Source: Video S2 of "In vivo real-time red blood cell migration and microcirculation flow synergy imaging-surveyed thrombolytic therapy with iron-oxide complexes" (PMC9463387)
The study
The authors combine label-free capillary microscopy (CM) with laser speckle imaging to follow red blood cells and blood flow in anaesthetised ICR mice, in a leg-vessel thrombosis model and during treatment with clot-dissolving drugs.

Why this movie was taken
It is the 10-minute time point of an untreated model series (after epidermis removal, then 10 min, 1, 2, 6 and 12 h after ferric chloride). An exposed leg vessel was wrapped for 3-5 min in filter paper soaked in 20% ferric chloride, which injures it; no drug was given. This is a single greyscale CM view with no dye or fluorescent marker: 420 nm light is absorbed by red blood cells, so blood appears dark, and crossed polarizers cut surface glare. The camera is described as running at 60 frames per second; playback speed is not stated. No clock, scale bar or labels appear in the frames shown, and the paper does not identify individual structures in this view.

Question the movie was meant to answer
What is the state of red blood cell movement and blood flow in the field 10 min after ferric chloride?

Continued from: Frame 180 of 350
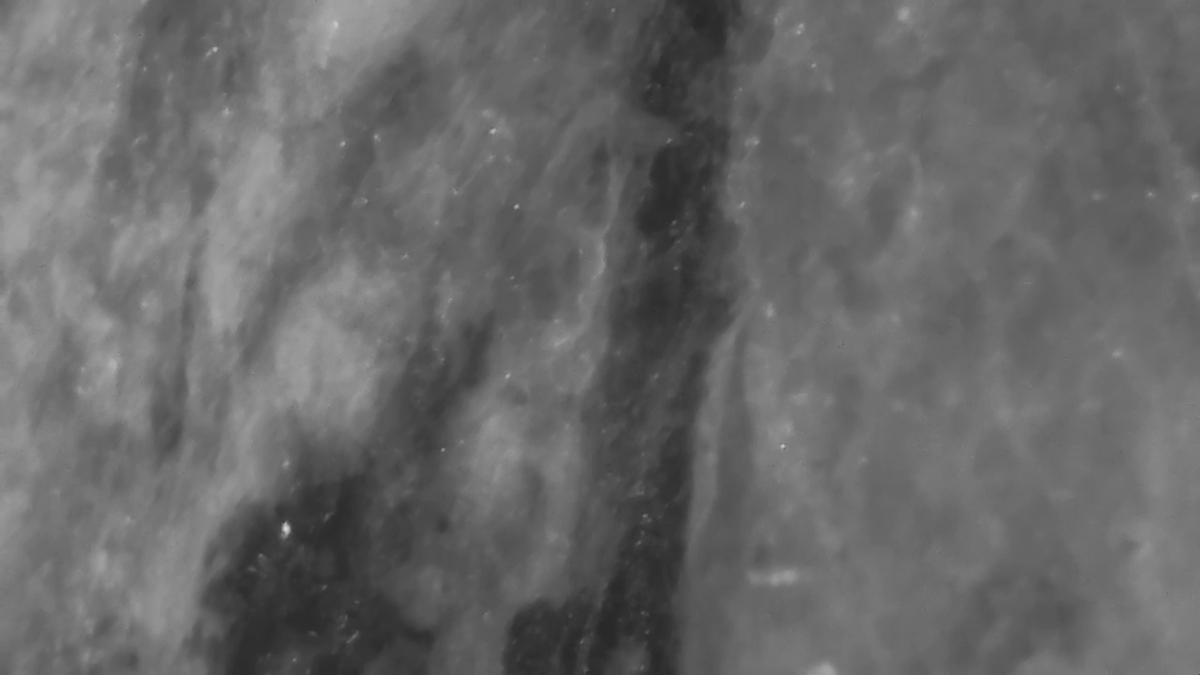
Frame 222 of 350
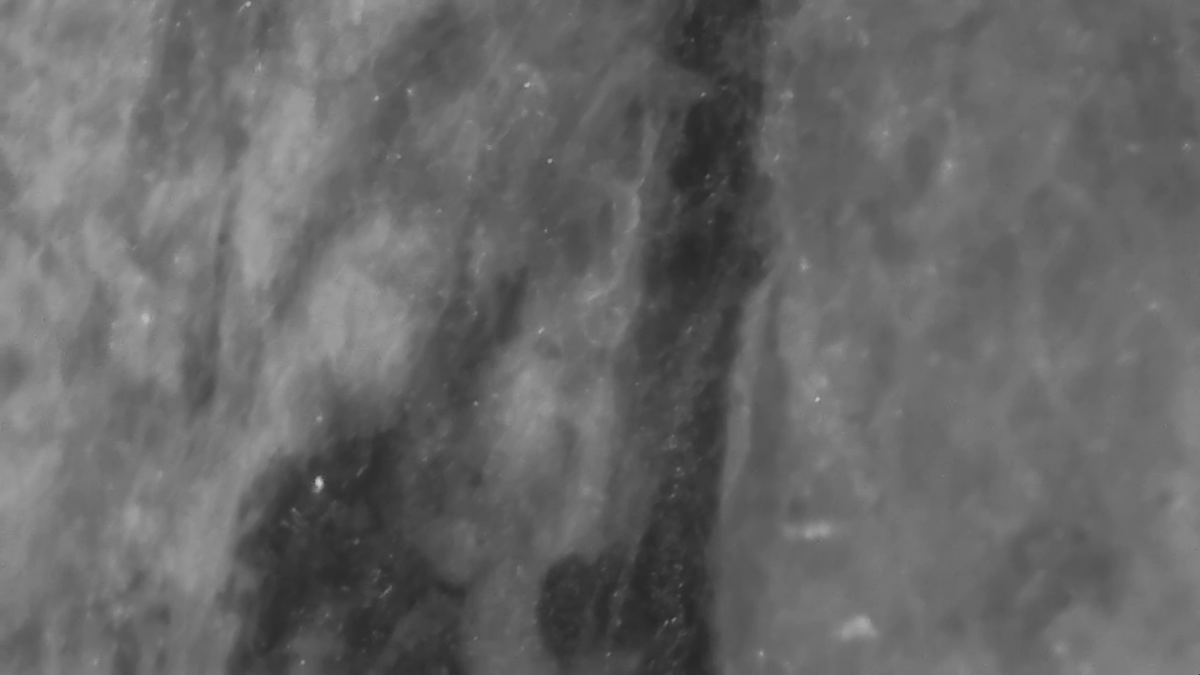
The red cells still show no movement of their own while the leg tissue continues back along the vessel axis and sideways. The return moves briskly, nearly stalls for about twenty frames apart from one small nudge, lurches at its fastest near frame 213, eases, and then quickens again towards the end. At 60 frames per second the stall lasts about 0.35 second, too long for one beat of a mouse heart, typically several per second, but it could fit breathing. One such cycle cannot separate breathing from uneven settling. Both sides of the vessel now travel almost equally, so little of the earlier turning or stretching persists.

Through fast and slow phases alike, the pale wedge and the dark stretches beside it hold their places against the vessel edge. During the stall the fine pattern of the band changes no more than that of the tissue beside it. The blood again looks held in place, although unresolved flow remains possible.

More of the rounded pocket returns to view, still dark, with a fine pale strand between it and the band. That strand could be vessel wall or overlying fibre, so whether their lumens connect remains open. The patch neither visibly spreads nor clears.

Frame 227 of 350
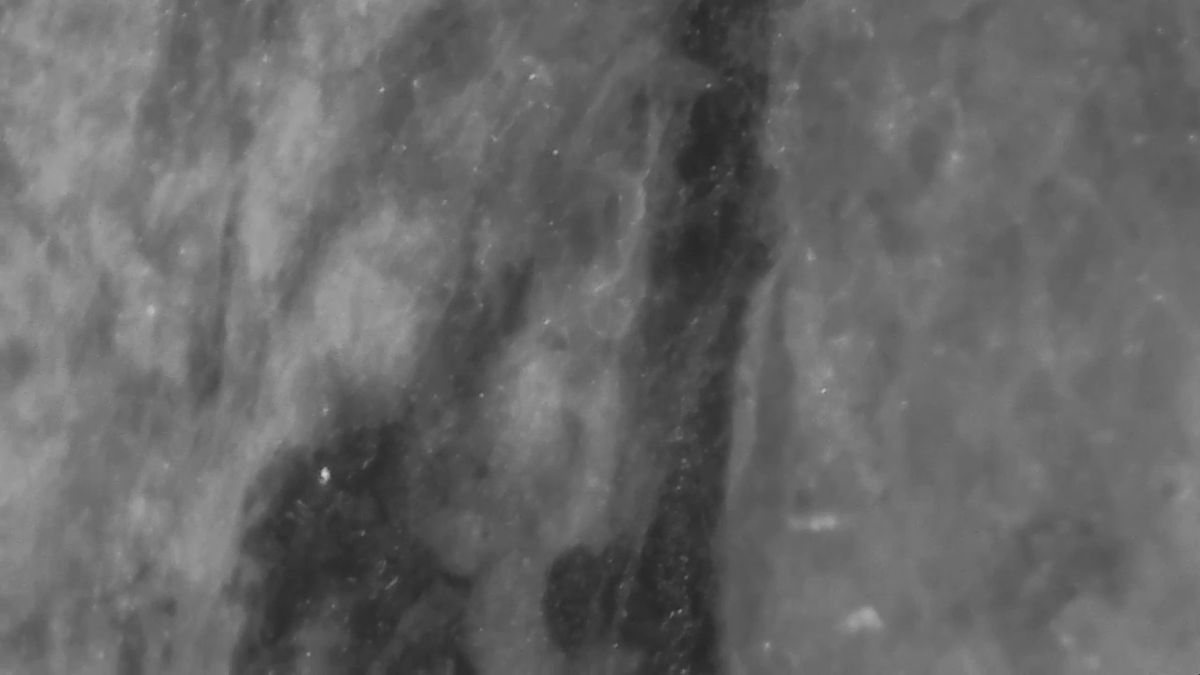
The leg tissue is easing out of the quick phase that ended the last interval, and the red cells still show no movement of their own. The tissue continues back along the vessel axis and sideways, with its largest step first and smaller steps afterwards. The patch and the tissue across the vessel travel almost equally, so the leg does not measurably turn or stretch. The short burst could be part of a breath or uneven settling; five frames are too few to show a rhythm.

Within the band, the pale wedge and adjoining dark blood keep their places against the vessel edge, and no clump or gap advances from one frame to the next. Such close sampling makes slow transport of coarse red cell clumps less likely, which fits stalled blood. Fast flow, or cells too evenly packed to resolve, could still escape detection. The pocket and patch remain blood-filled, without visible spreading or drainage.

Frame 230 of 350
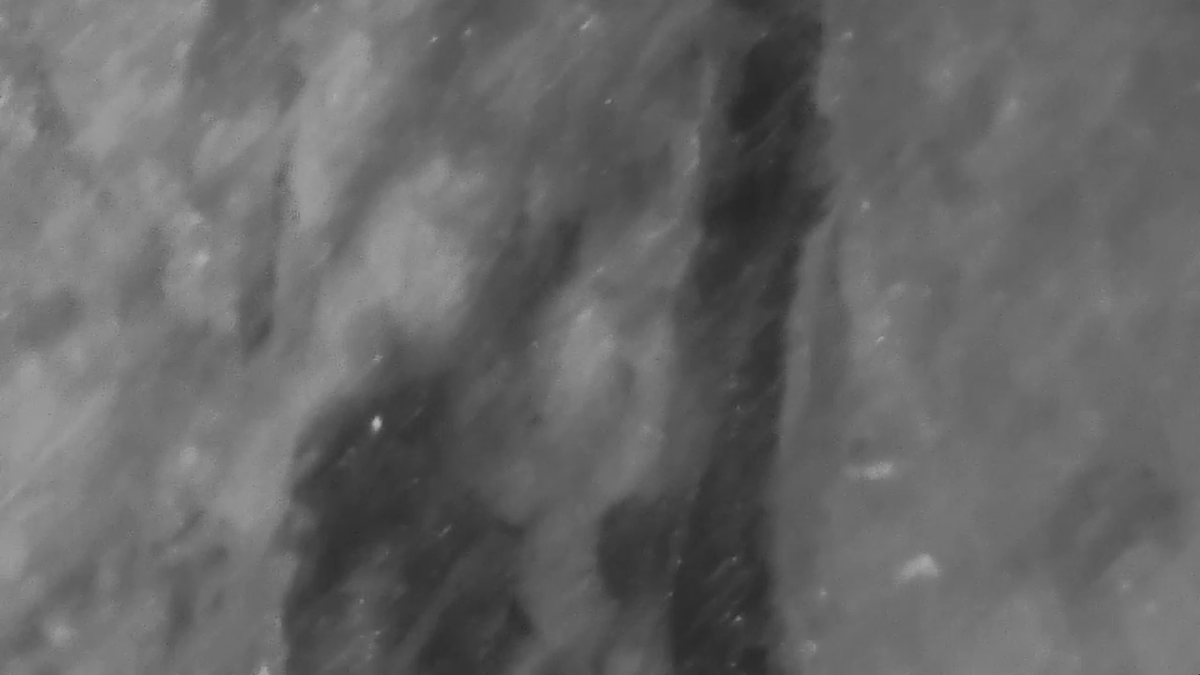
The leg tissue suddenly jolts, so the easing I described in the last note was only brief. It continues back along the vessel axis and sideways, with a moderate step, then one several times larger, then another large one. Patch, band and the tissue across the vessel share this jolt almost equally. At its peak the tissue moves roughly ten times faster than in the small push near frame 223, so the two are not alike and set no heartbeat rhythm. A muscle twitch, a gasp, slipping tissue or handling could each give one isolated jerk; nothing here chooses between them.

The red cells show no transport of their own. Fine streaks now cross the band, but they run obliquely to the vessel and parallel to those in bloodless tissue, so they reflect smearing by leg motion, not flow. This smearing also makes the interval a weak test for stasis. The patch and pocket stay blood-filled, without visible spreading or drainage.

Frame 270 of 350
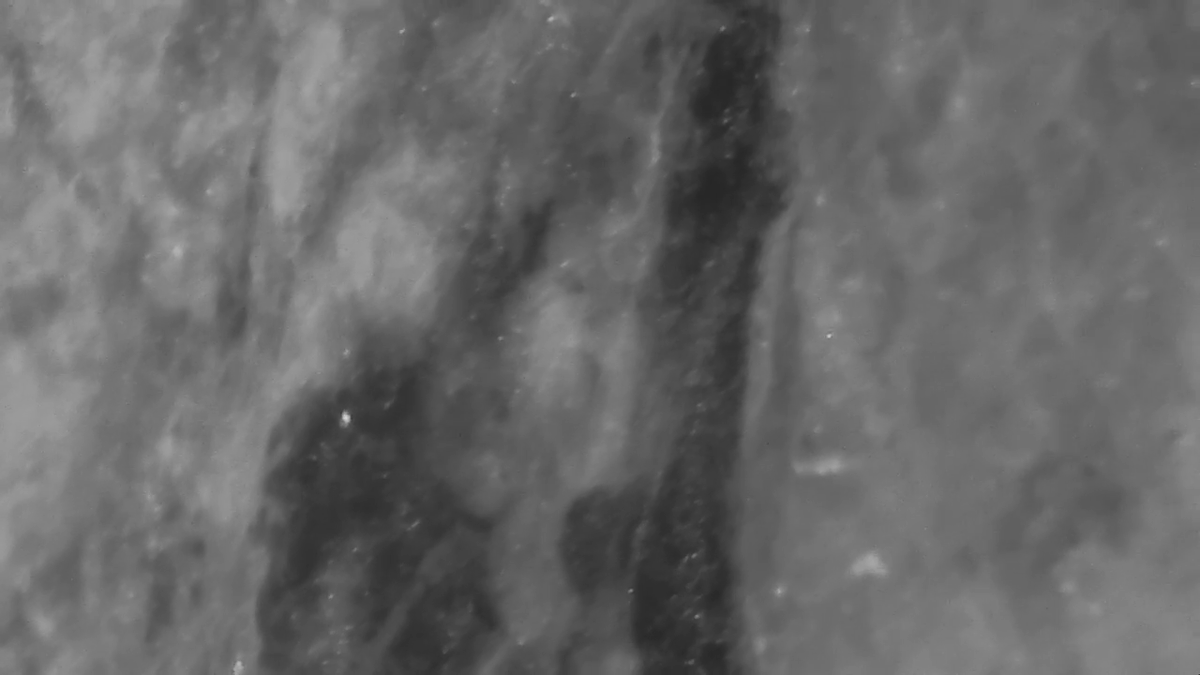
The leg tissue comes nearly to rest and then turns, while the red cells still show no transport of their own. The jolt dies away with one small aftershock, the tissue barely moves from about frame 241 to 253, then it runs back sideways, with a burst near frame 260 and growing speed at the end. Along the vessel axis it reverses near frame 255, soon after the sideways return gathers pace. About 115 frames separate this axial turn from the first, near 1.9 seconds at 60 per second. That half-cycle is slow for a mouse breath, so settling or handling probably fits better.

During this return, tissue across the vessel moves farther sideways than the patch side, so the leg again deforms or tilts slightly.

The pause gives the cleanest test so far. With the tissue almost still and sharply focused, the band's dark and pale filling stays fixed against the wall. Over fourteen frames its fine pattern is preserved as well as that of the tissue beside the patch (correlation about 0.97 in both), whereas a moving pattern about 40 per cent as strong as the visible one would have lowered it detectably. This strengthens the case for stalled blood, but fainter moving texture, fast or evenly packed red cells could still escape notice, and the pale specks over the band probably lie on its surface. The patch and pocket neither spread nor drain visibly.

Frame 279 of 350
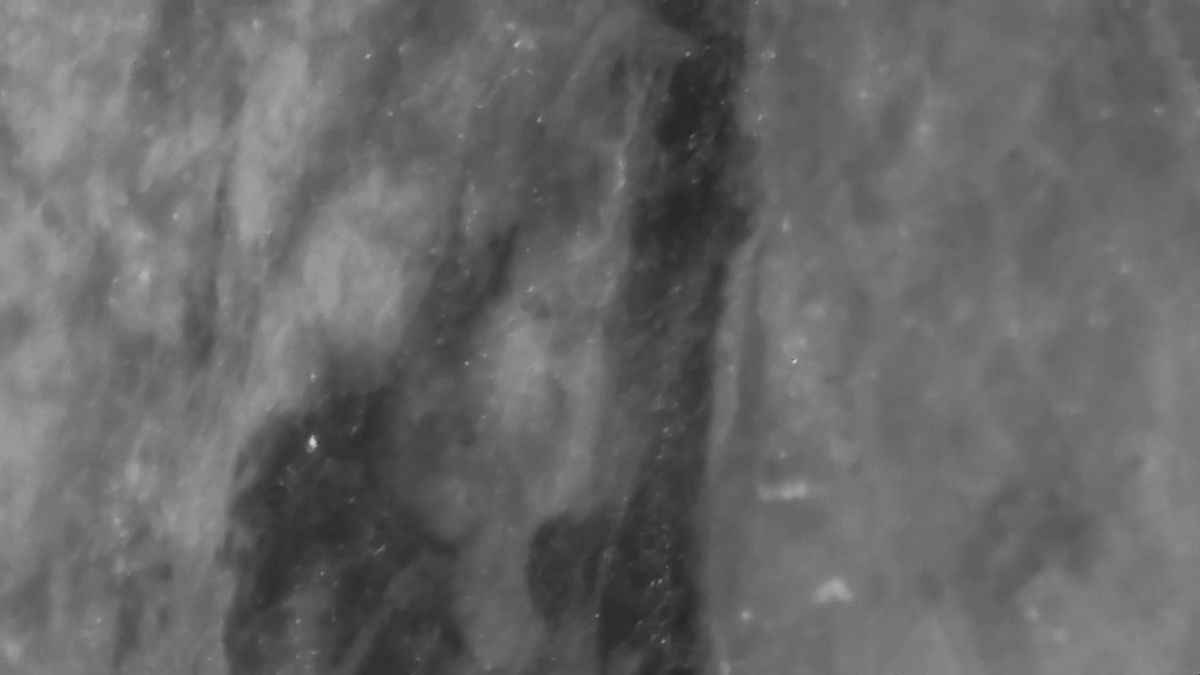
The leg tissue is still swinging back toward its first direction of travel, both sideways and along the vessel axis, while the red cells show no transport of their own. The movement is quickest early, then falls to a crawl by the end. Patch, band and the tissue across the vessel travel almost equally, so the tilt or deformation of the last note does not build further. A brief push followed by settling could be breathing, muscle tone or handling, and this interval cannot choose between them.

The fine specks over the band ride with the wall, from the dense upper stretch to beside the pocket. That supports a surface origin and rules out their being markers of flow. The band's dark and mottled filling also stays fixed as the tissue slows, which again fits stalled blood without excluding flow too fast or even to resolve.

The pale wedge returns to view at the same place along the blood column, so it has stayed anchored. The patch neither spreads nor drains visibly.

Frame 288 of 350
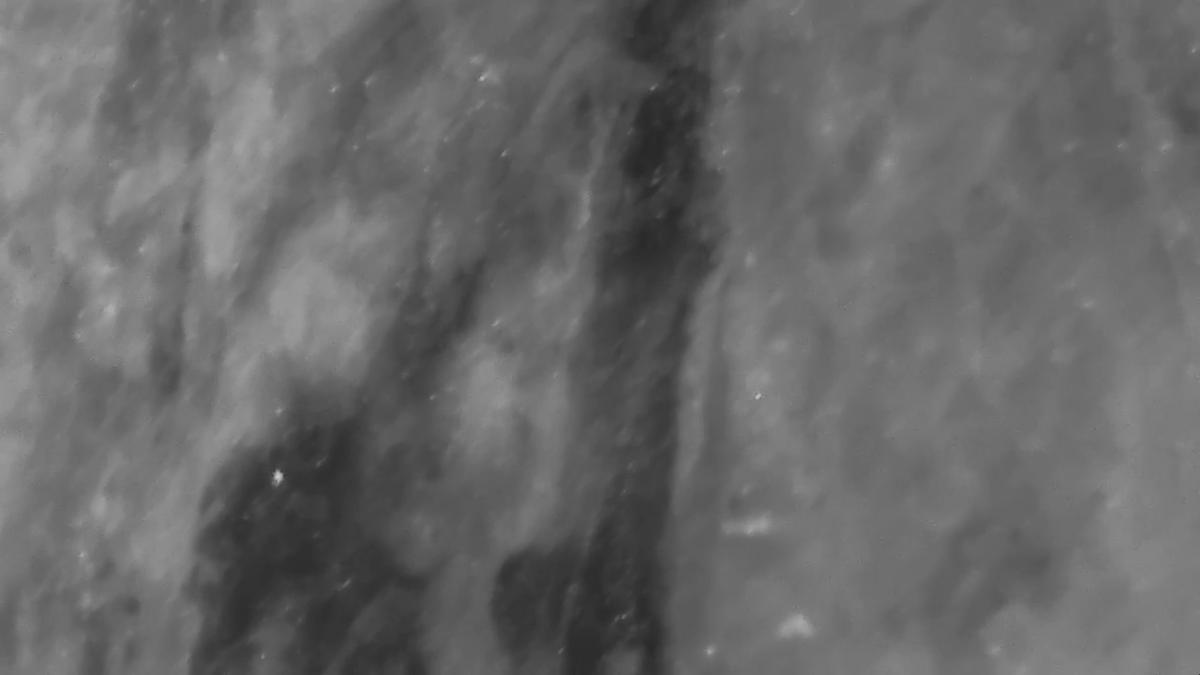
The leg tissue picks up speed again, so the crawl at the end of the last note was a pause, not the leg coming to rest. It starts slowly, then moves faster with nearly every step, along the vessel axis in its first direction and sideways together. Patch, band and the tissue across the vessel travel almost equally, so the leg shifts without measurable turning or stretching. With the pushes near frames 260 and 274, this is the third in a row about 14 frames apart, or 0.23 second at 60 frames per second. That is slow for a single beat of a mouse heart and fast for a breath under anaesthesia, so breathing, muscle tone or handling all remain open.

The red cells show no transport of their own. While the motion is still slow, the dense stretch below the pale wedge and the mottled blood beyond it hold their places against the wall, consistent with stalled blood. Later, oblique smearing along the travel direction weakens the test and is not flow. Pocket and patch remain blood-filled, with no visible spreading or drainage.

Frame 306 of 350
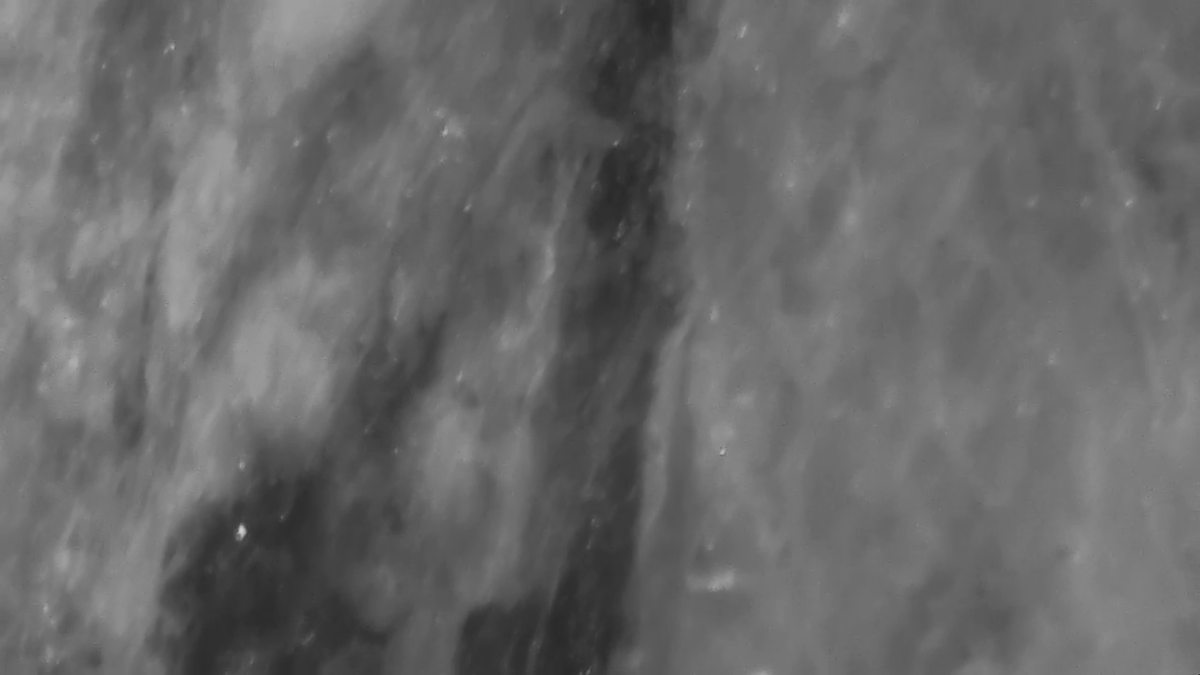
The leg tissue moves in two pushes separated by near-rest, always along the vessel axis in its first direction and sideways, while the red cells show no transport of their own. The opening push fades within a few frames, the tissue creeps, then the fastest movement comes at the end. Counting from the push near frame 260, successive surges are roughly 14 to 18 frames apart, or 0.23 to 0.3 second at 60 frames per second. That could be a fast breath or a slow heartbeat for an anaesthetised mouse. Four loosely timed pushes without recoil cannot choose between these, or exclude handling.

The creep gives another sharp look at the vessel. The dense blood below the pale wedge and the mottled filling beyond it stay fixed against the wall, and their fine pattern lasts as well as that of the tissue beside the patch. This fits stalled blood; fast or evenly packed flow could still escape notice. The final steps smear this detail. The patch neither spreads nor clears.

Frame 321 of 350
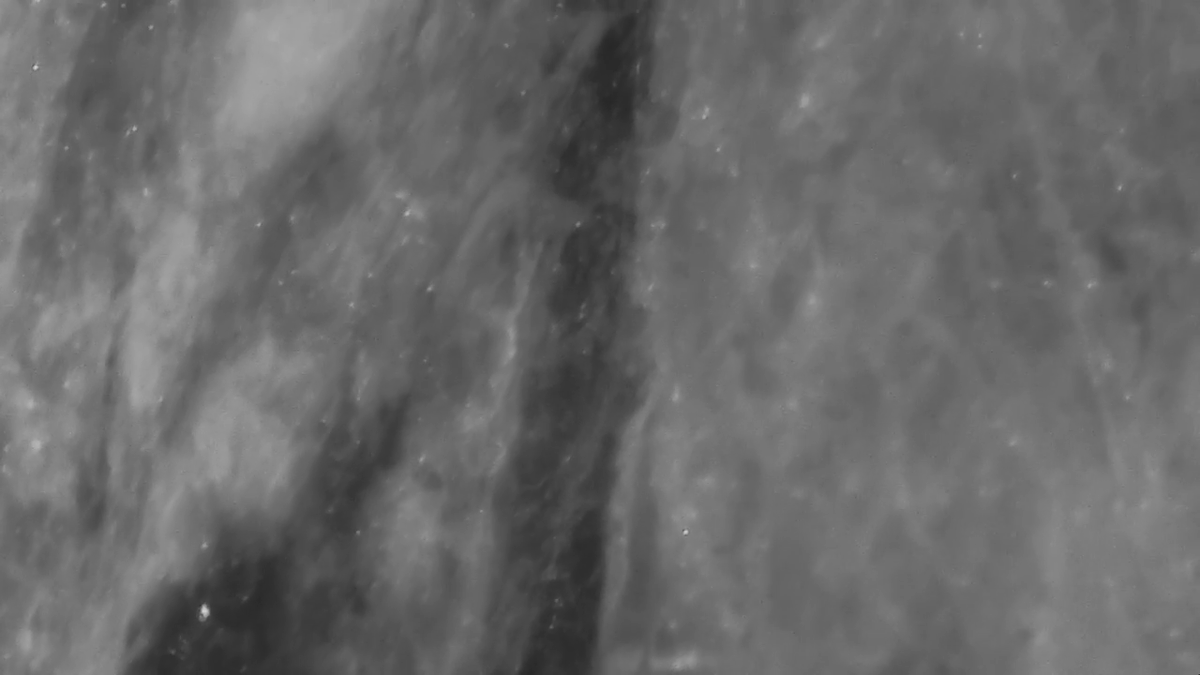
The leg tissue coasts on in its first direction along the vessel axis and sideways, while the red cells again show no transport of their own. The push that closed the last interval peaks at once, then dies away through smaller surges near frames 310, 315 and 319, with no full rest. Patch, band and tissue across the vessel travel almost equally. These surges are only three to five frames apart, so the wider spacing of 14 to 18 frames does not hold here, which weakens the idea of a single breathing rhythm.

As movement slows, sharper detail returns: the pale wedge and mottled blood below it keep their places against the wall, consistent with stalled blood, though fast or evenly packed flow could escape notice.

The faint bulge beyond the wedge is back in view, still small and confined beside the vessel, which argues against continuing brisk leakage there and leaves a side branch plausible. Farther along, the blood column narrows beside pale tissue, through either covering fibres or a thinner lumen. The visible part of the patch neither spreads nor clears.

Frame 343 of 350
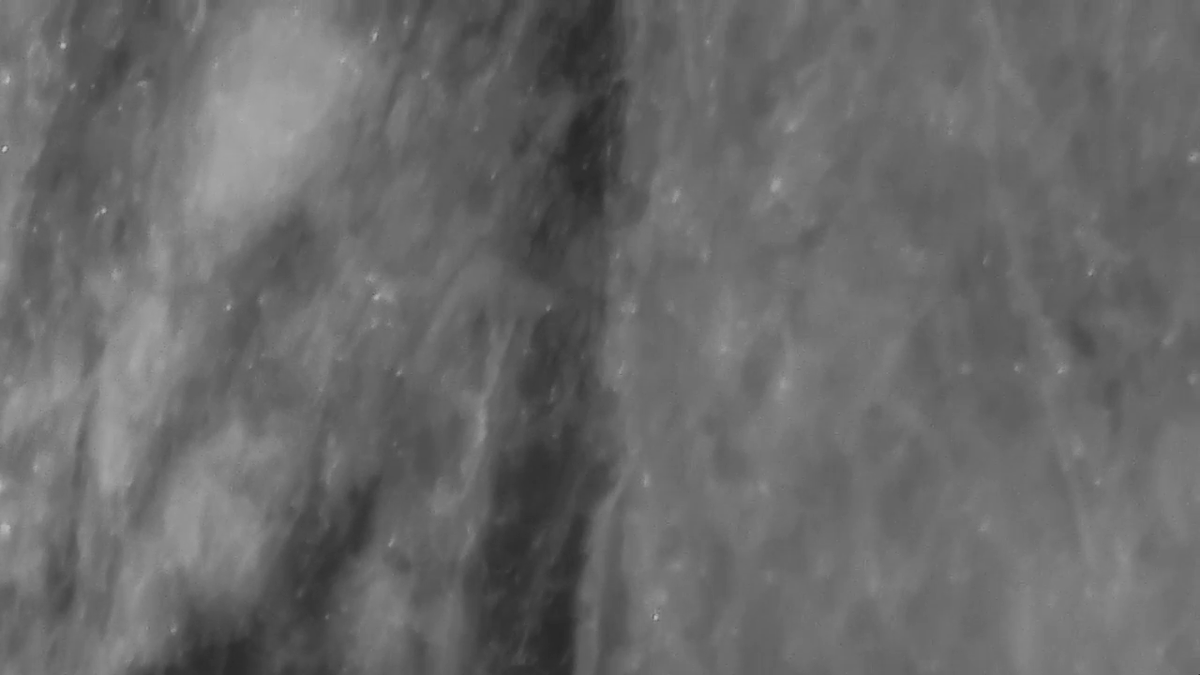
The leg tissue carries its blood farther in the first direction, along the vessel axis and sideways, and the red cells still show no transport of their own. The tissue creeps for about eight frames, then moves two to three times faster, unevenly, with its fastest step last. The spacing of 14 to 18 frames would have put a surge during that creep, so that timing now looks doubtful; irregular breathing, muscle tone or handling all remain possible.

Patch, band and the tissue across the vessel travel almost equally, so the leg shifts without measurable turning. The pale wedge, the dense blood on either side and the small bulge keep their places against the wall, which fits stalled blood, though fast or evenly packed flow could escape notice.

Newly exposed blood continues past the narrowed stretch, crossed by a paler gap that could be covering fibres or thinner filling, so the narrowing is not a complete break in the column. Most of the patch has left view; its tapering strip neither spreads nor clears.

